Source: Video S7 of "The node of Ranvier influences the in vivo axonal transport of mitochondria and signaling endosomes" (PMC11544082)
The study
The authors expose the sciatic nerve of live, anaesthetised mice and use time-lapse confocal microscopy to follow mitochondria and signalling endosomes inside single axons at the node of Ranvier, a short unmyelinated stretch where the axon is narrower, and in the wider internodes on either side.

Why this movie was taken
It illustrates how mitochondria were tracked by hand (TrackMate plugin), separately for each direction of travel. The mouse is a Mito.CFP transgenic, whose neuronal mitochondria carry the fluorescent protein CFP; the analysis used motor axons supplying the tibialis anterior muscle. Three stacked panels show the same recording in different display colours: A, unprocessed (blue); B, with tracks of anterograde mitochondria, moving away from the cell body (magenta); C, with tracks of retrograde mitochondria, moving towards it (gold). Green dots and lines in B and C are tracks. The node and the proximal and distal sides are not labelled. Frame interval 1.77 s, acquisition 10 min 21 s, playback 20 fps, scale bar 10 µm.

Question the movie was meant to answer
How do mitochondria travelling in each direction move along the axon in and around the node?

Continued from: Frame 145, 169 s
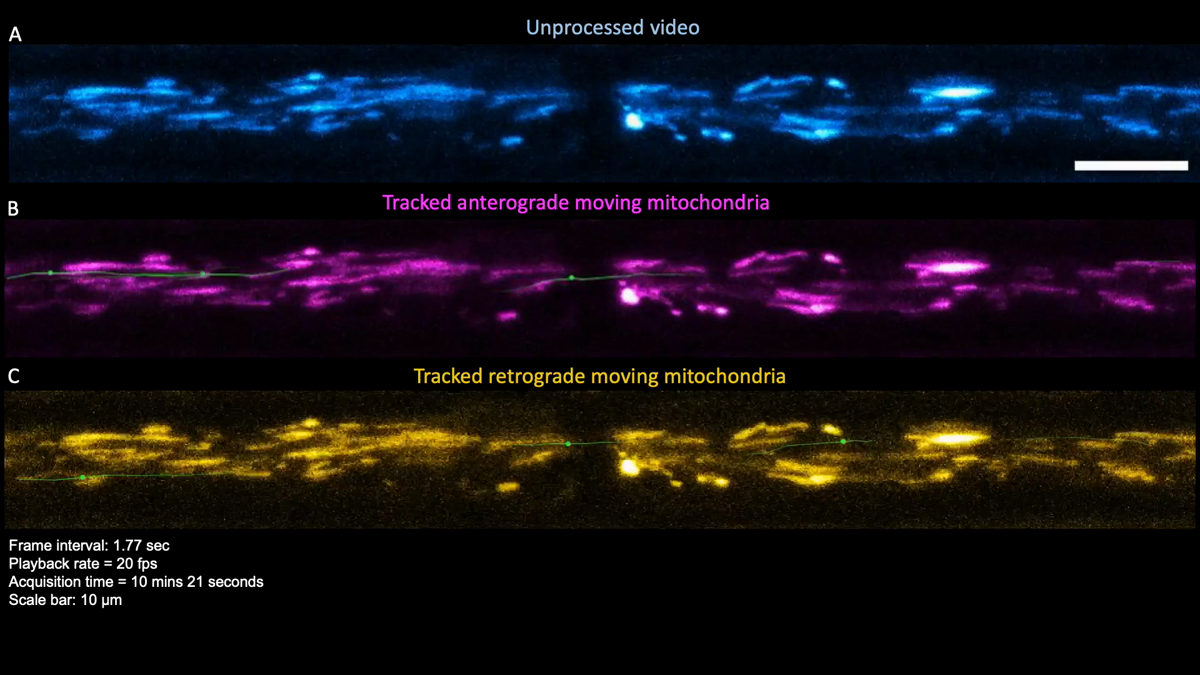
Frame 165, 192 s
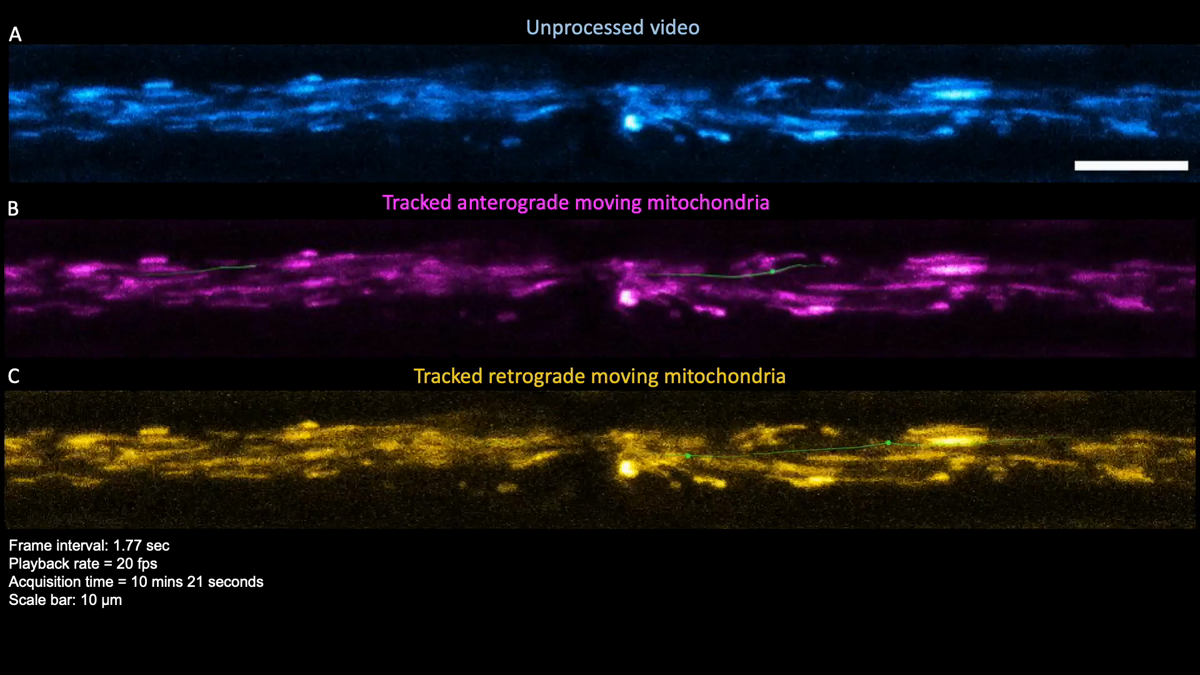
Kinesin and dynein have probably carried the two opposing mitochondria past each other at the node, so any mutual hindrance was brief. The anterograde one resumes at about 0.6 µm/s through the gap and past the anchored cluster, then reaches roughly 1 µm/s in the distal internode. The retrograde one continues at about 0.5 µm/s, until its track ends among proximal rods after 184 s. Recovery beyond the cluster fits local crowding or resistance, although renewed motor engagement would look the same.

In the distal internode, the retrograde mitochondrion that had stopped near the bright group stops again, for about 6 s, then heads toward the node at 0.4–0.5 µm/s. Repeated stops by one organelle, well away from the constriction, suggest intermittent motor engagement or tethering. Another retrograde one follows at about 1.3 µm/s without slowing noticeably at the bright distal group, among the fastest here, so parked neighbours need not impede cargo.

Two anterograde tracks end within about 3 µm of each other, just short of dense proximal rods, well before the node. That could be a docking region, or simply where moving organelles become untraceable. Rod outlines blur and sharpen throughout the axon, again favouring focal drift.

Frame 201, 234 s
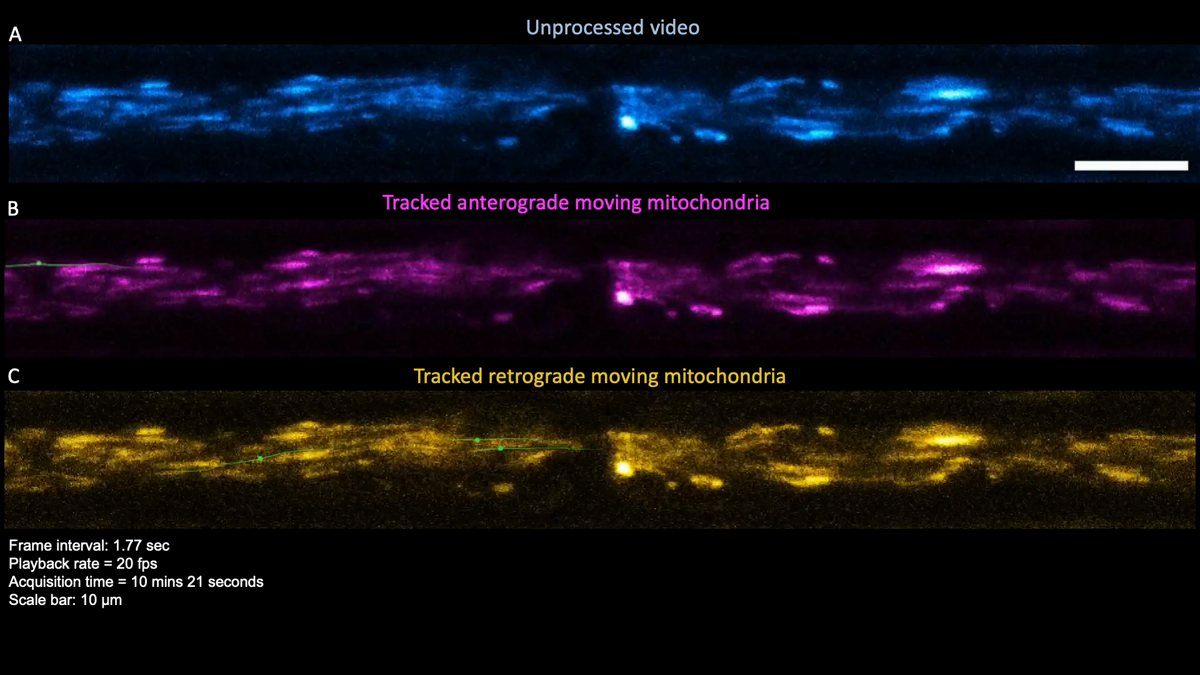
Dynein has probably drawn two retrograde mitochondria through the node in close succession. The leader is most likely the one that kept stopping in the distal internode: at 194 s a mark continues within 1 µm of where that track was last drawn. It creeps toward the gap at about 0.35 µm/s, lies inside it by 213 s, and crosses at 0.5 without a stop. So this organelle was slowest before the constriction rather than within it. The second follows about 3 µm behind at 220 s, at 0.4–0.5 µm/s. Among the proximal rods the leader barely gains speed (0.6 µm/s) while the follower rises to nearly 0.8. They keep similar pace on slightly different paths, so they may be on neighbouring microtubules.

Kinesin-driven progress is more erratic. The anterograde mitochondrion that had cleared the node slows to 0.3, then about 0.15 µm/s in the distal internode, before running 7 µm at 1 µm/s to the bright distal group, where its track ends. Its deepest slowing thus falls outside the node, fitting intermittent motor engagement or a local tether.

The strand bridging the gap brightens around 206–213 s and then fades, as passing cargo or focal drift could each produce. The anchored cluster remains.

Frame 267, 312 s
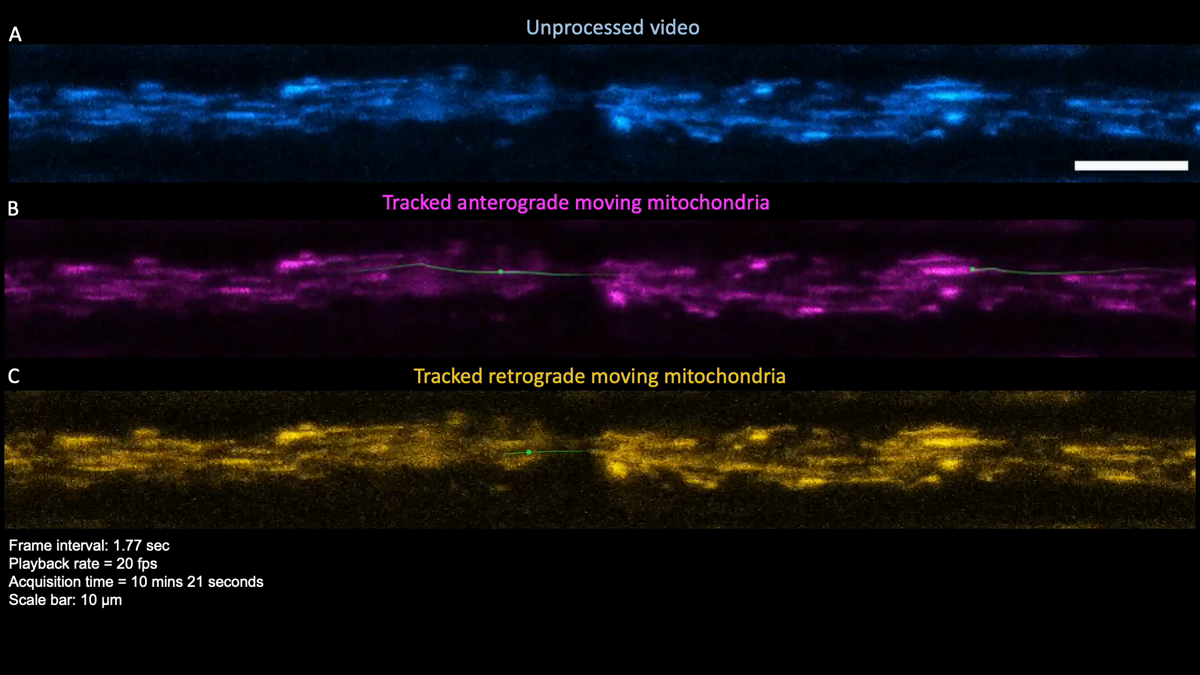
Dynein has probably drawn another retrograde mitochondrion past the anchored cluster and through the node, slowly but without a visible stop. It averages about 0.4 µm/s from just distal to the cluster to the gap's edge (286–299 s), then 0.5 µm/s across it. Again the narrow gap is no slower than the crowded approach. By contrast, a retrograde mitochondrion in the proximal internode covers about 18 µm at 1.7 µm/s (267–277 s), the fastest run so far, which shows how slow the one at the node is for dynein-driven cargo in this axon.

An anterograde mitochondrion, presumably kinesin-driven, covers about 12 µm of proximal internode at 0.95 µm/s. At 312 s it is about 2.4 µm from the retrograde one, on a slightly different path, so a passing encounter looks imminent. Another had managed only about 0.6 µm/s further proximally, before its mark was lost.

Distally, an anterograde mitochondrion leaves the bright group at about 1 µm/s, and a second track starts there at 312 s. They may be restarting, or simply emerging from bright neighbours.

Most rods hold position from 234 to 299 s, supporting anchoring. The later dimming and changed outlines again fit focal drift.

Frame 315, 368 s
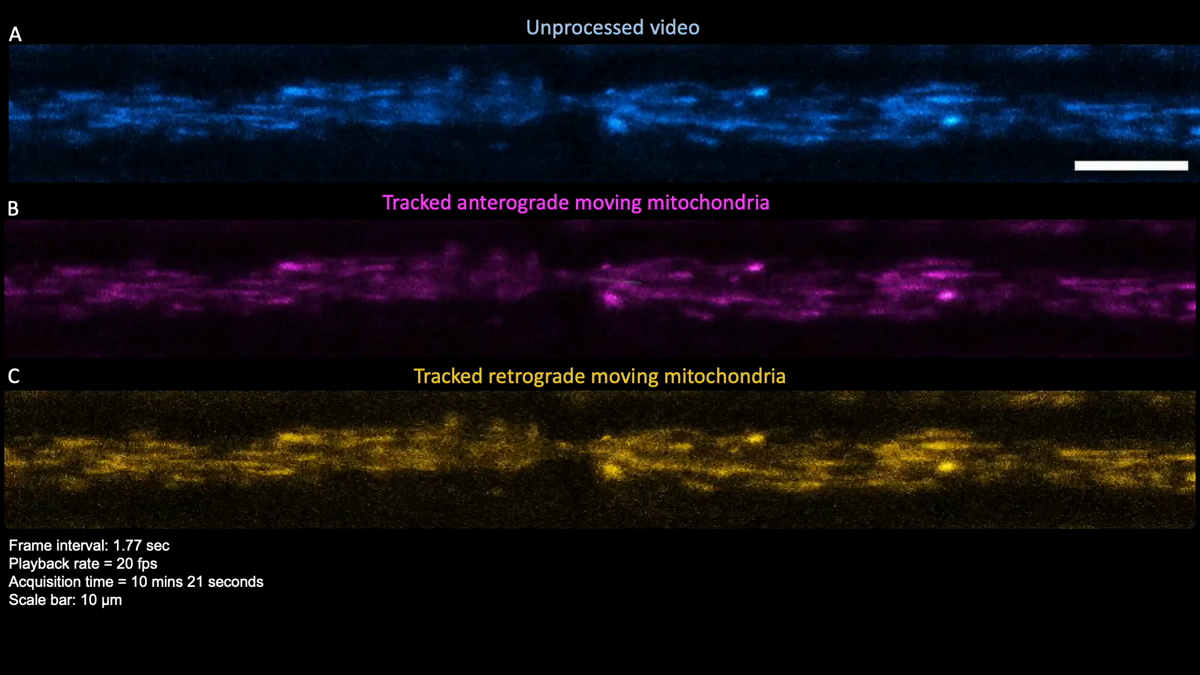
Kinesin has probably carried two more anterograde mitochondria through the node along almost the same path, each losing speed there. The first passes the oncoming retrograde mitochondrion at about 312–313 s, just proximal to the gap and about 1 µm to its side, and neither stops. It then stands almost still for about 3.5 s (318–321 s) at the gap's proximal edge, although the retrograde one has already gone by, before crossing and passing the anchored cluster at 0.8–0.9 µm/s. A brief motor disengagement or a tether at the mouth of the constriction would explain this better than a head-on block. The second rises from 0.75 to 0.85 µm/s on reaching the gap, then averages 0.7 through it without stopping. Its track ends just past the cluster, in docking or lost visibility.

The mitochondrion leaving the bright distal group runs about 19 µm at 1.1 µm/s to the edge of view. A retrograde one, presumably dynein-driven, follows the axon's margin in the far proximal internode at only 0.5–0.6 µm/s and holds still there for about 4 s, so slow movement is again not unique to the node.

No tracks are marked at 368 s. In the distal group, rods dim while a neighbouring rounded mitochondrion stays bright, favouring focal drift over uniform bleaching.

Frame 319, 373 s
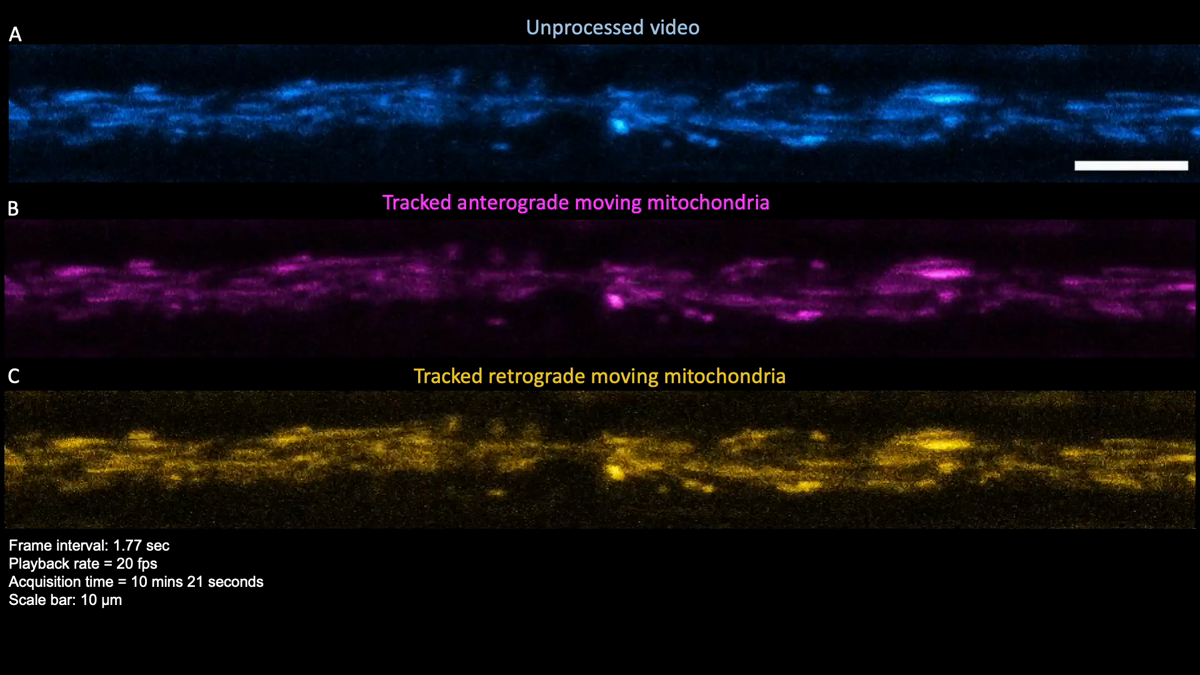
No motor-driven run can be followed over these few seconds: neither direction has a marked mitochondrion, and the parked population mostly keeps its place. Tracks end and start one organelle at a time, so an empty interval probably reflects sparse traffic rather than a halt in transport.

In the distal internode, a rounded mitochondrion near one margin fades as another appears about 5–6 µm farther distally. This could pass for a fast anterograde jump, but both are visible together at 370 s, so they are probably separate organelles at different depths. In the bright distal group, a rounded mitochondrion likewise dims while a rod beside it brightens. Small mitochondria also emerge along the opposite margin on both sides of the node, all in the same one or two steps, as a focal shift would produce.

The cluster at the node's distal edge regains brightness without moving, so its earlier dimming was probably not dispersal or bleaching, and it still looks anchored.

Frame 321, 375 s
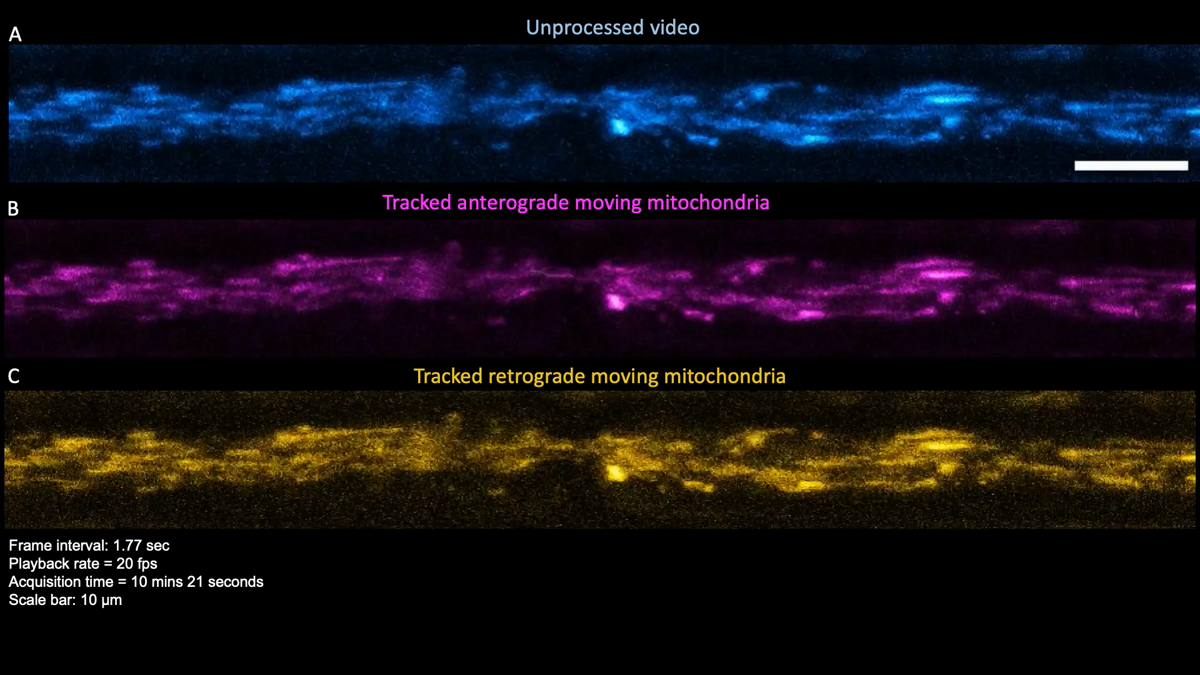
Mitochondrial transport still shows no marked run in either direction, and the parked population essentially holds its place, so these two seconds add little about motor-driven movement.

In the distal internode, two small mitochondria along the margin now look like one short rod. Nearby central rods become more continuous, while a rounded mitochondrion on the opposite side fades. Small mitochondria at the proximal margins also dim in the same interval, partly undoing their recent appearance. Such joint changes on both sides of the node favour a further focal shift over fusion or departure of individual organelles.

The thin strand across the gap becomes a little clearer, but no displacement can be followed along it. It could be a slender mitochondrion lying in the narrow axon or moving through it, or simply better focus. The bright cluster at the distal edge stays put, consistent with anchoring.

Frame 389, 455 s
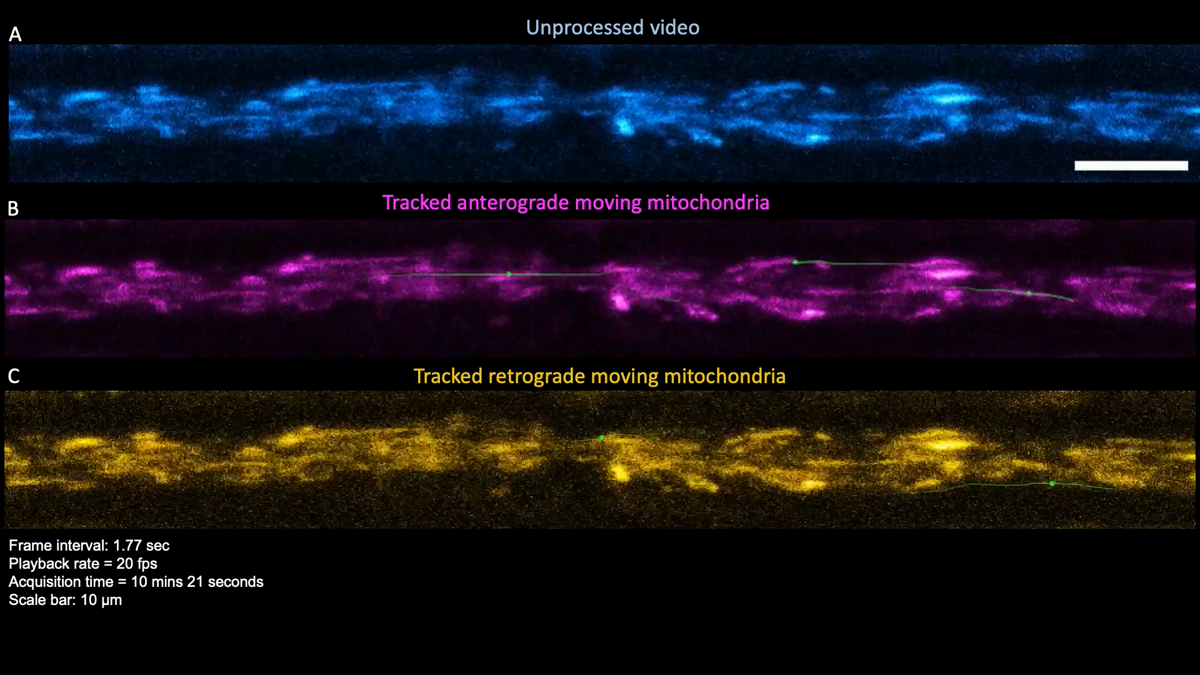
Transport resumes, mostly anterograde at the node, so the quiet spell was a lull in sparse traffic. Kinesin-1 probably carries four mitochondria through. The first passes the gap and anchored cluster at about 0.65 µm/s, then averages 0.75 in the distal internode. The second falls from 0.9 to 0.65 µm/s. A closely spaced pair takes separate paths: one slows from about 0.7 to 0.45 µm/s as it reaches and crosses the gap, whereas the other holds 0.5 and rises to 0.65. Another anterograde mitochondrion approaches at about 0.95 µm/s.

A retrograde mitochondrion, presumably dynein-driven, comes through against them (414–435 s). It averages about 0.45 µm/s across the gap, holds for about 3 s near its proximal edge, and passes the last three of the four in turn within about 4 µm of axon. The bundle thus carries opposing traffic on several tracks at once. The slowing coincides with these meetings, but only for some cargo.

In the distal internode, two retrograde mitochondria run side by side along opposite margins past the bright group at about 1.1–1.2 µm/s, and an anterograde one leaves it at about 0.75. At 455 s, a retrograde mitochondrion is marked at the gap's distal edge.

The cluster stays anchored; rods elsewhere change outline without consistent displacement, again favouring focal drift.

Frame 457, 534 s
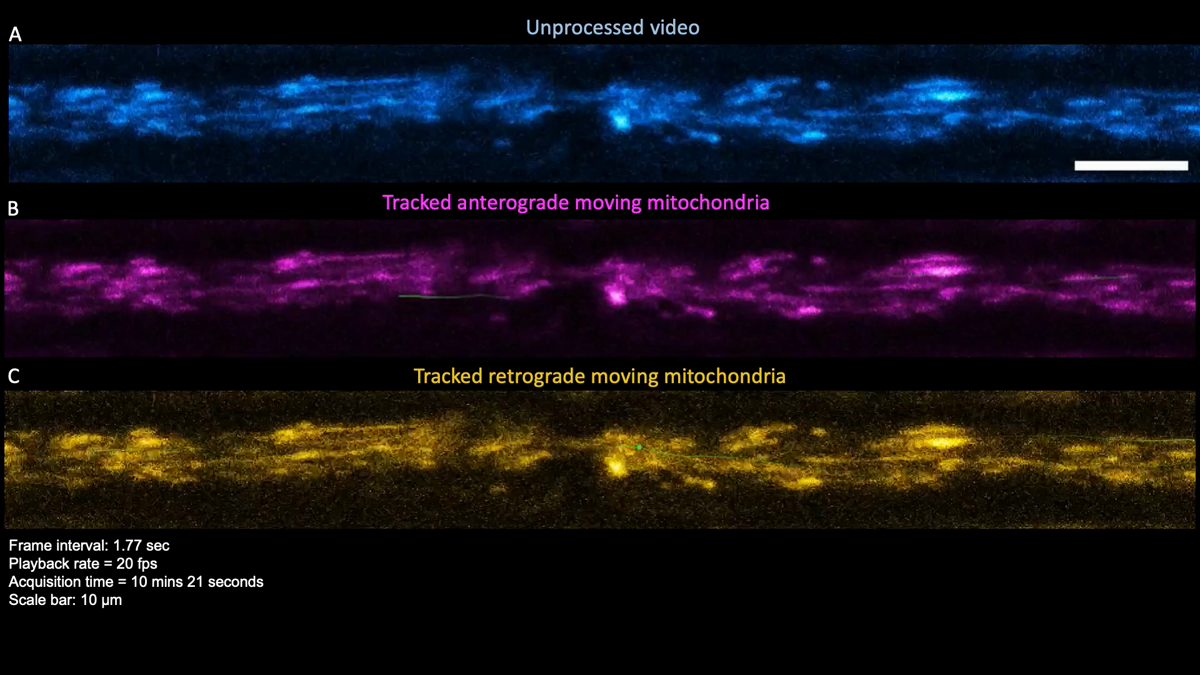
Dynein has probably hauled a retrograde mitochondrion into the node and lost its progress there: it slows at the gap's distal edge and then stands still inside the gap for about 7 s (457–464 s). An anterograde mitochondrion, arriving at about 0.9 µm/s, slows to 0.4 as it comes level and passes at about 465 s. The retrograde one starts moving again at that moment, reaching about 1.5 µm/s among the proximal rods, while the anterograde one recovers to 0.7–0.9 in the distal internode. Mutual hindrance in the narrow bundle fits this timing, but the retrograde one had stopped while its partner was still some 4 µm away, so tethering or motor disengagement is just as possible. The node was not blocked.

Another anterograde mitochondrion approaches at about 0.9 µm/s, is inside the gap by 494 s and crosses at 0.7–0.9, hardly slowed. A third anterograde track begins at 494 s, already distal to the cluster, and runs on at 0.8.

In the proximal internode, a retrograde mitochondrion covers about 31 µm at 1.1 µm/s. In the distal internode, another covers about 27 µm at 1.3 µm/s, reaching the anchored cluster at 534 s. The cluster and most rods hold position, so transport continues past a largely parked population.

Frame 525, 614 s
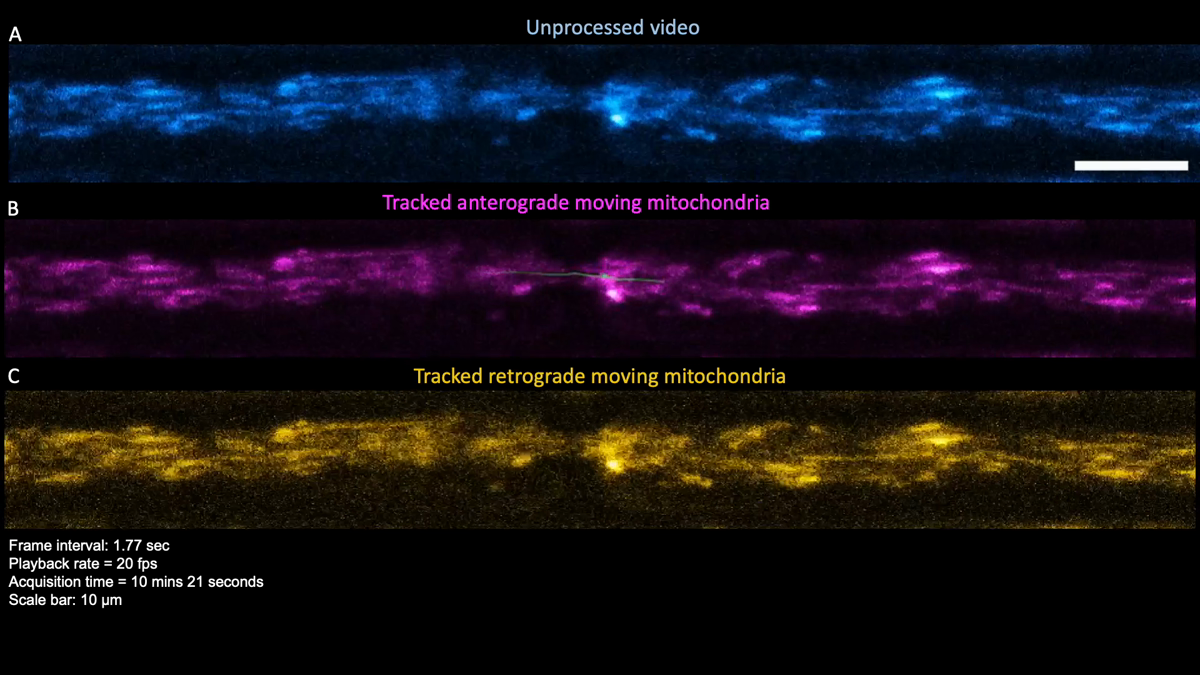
Dynein and kinesin have probably carried opposing mitochondria past each other at the node, both slowly. The retrograde one, which had reached the anchored cluster at about 1.3 µm/s, all but halts beside it for about 7 s (535–542 s), moves into the gap, and halts again for about 4 s (549–553 s). The anterograde one comes up at about 0.75 µm/s, slows to 0.3 from just proximal to the gap onward and nearly stops inside it at 566–569 s. Their marks exchange order near the gap's proximal edge at about 558 s. The retrograde mitochondrion's first halt came while the other was still some 10 µm or more away, and the anterograde one's near-stop came after they had passed, so the encounter alone cannot explain the slowing. Crowding in the narrow bundle, drag from the parked cluster or tethering remain possible.

By 614 s another anterograde mitochondrion has covered nearly the same stretch at about 0.75 µm/s, with no retrograde mark after about 572 s, so the passage itself permits faster travel. In the distal internode, an anterograde one reaches the bright group at about 0.8 µm/s, and two retrograde ones approach the group at about 1 µm/s.

The cluster dims and recovers in place, so after ten minutes it still looks anchored while traffic filters past.

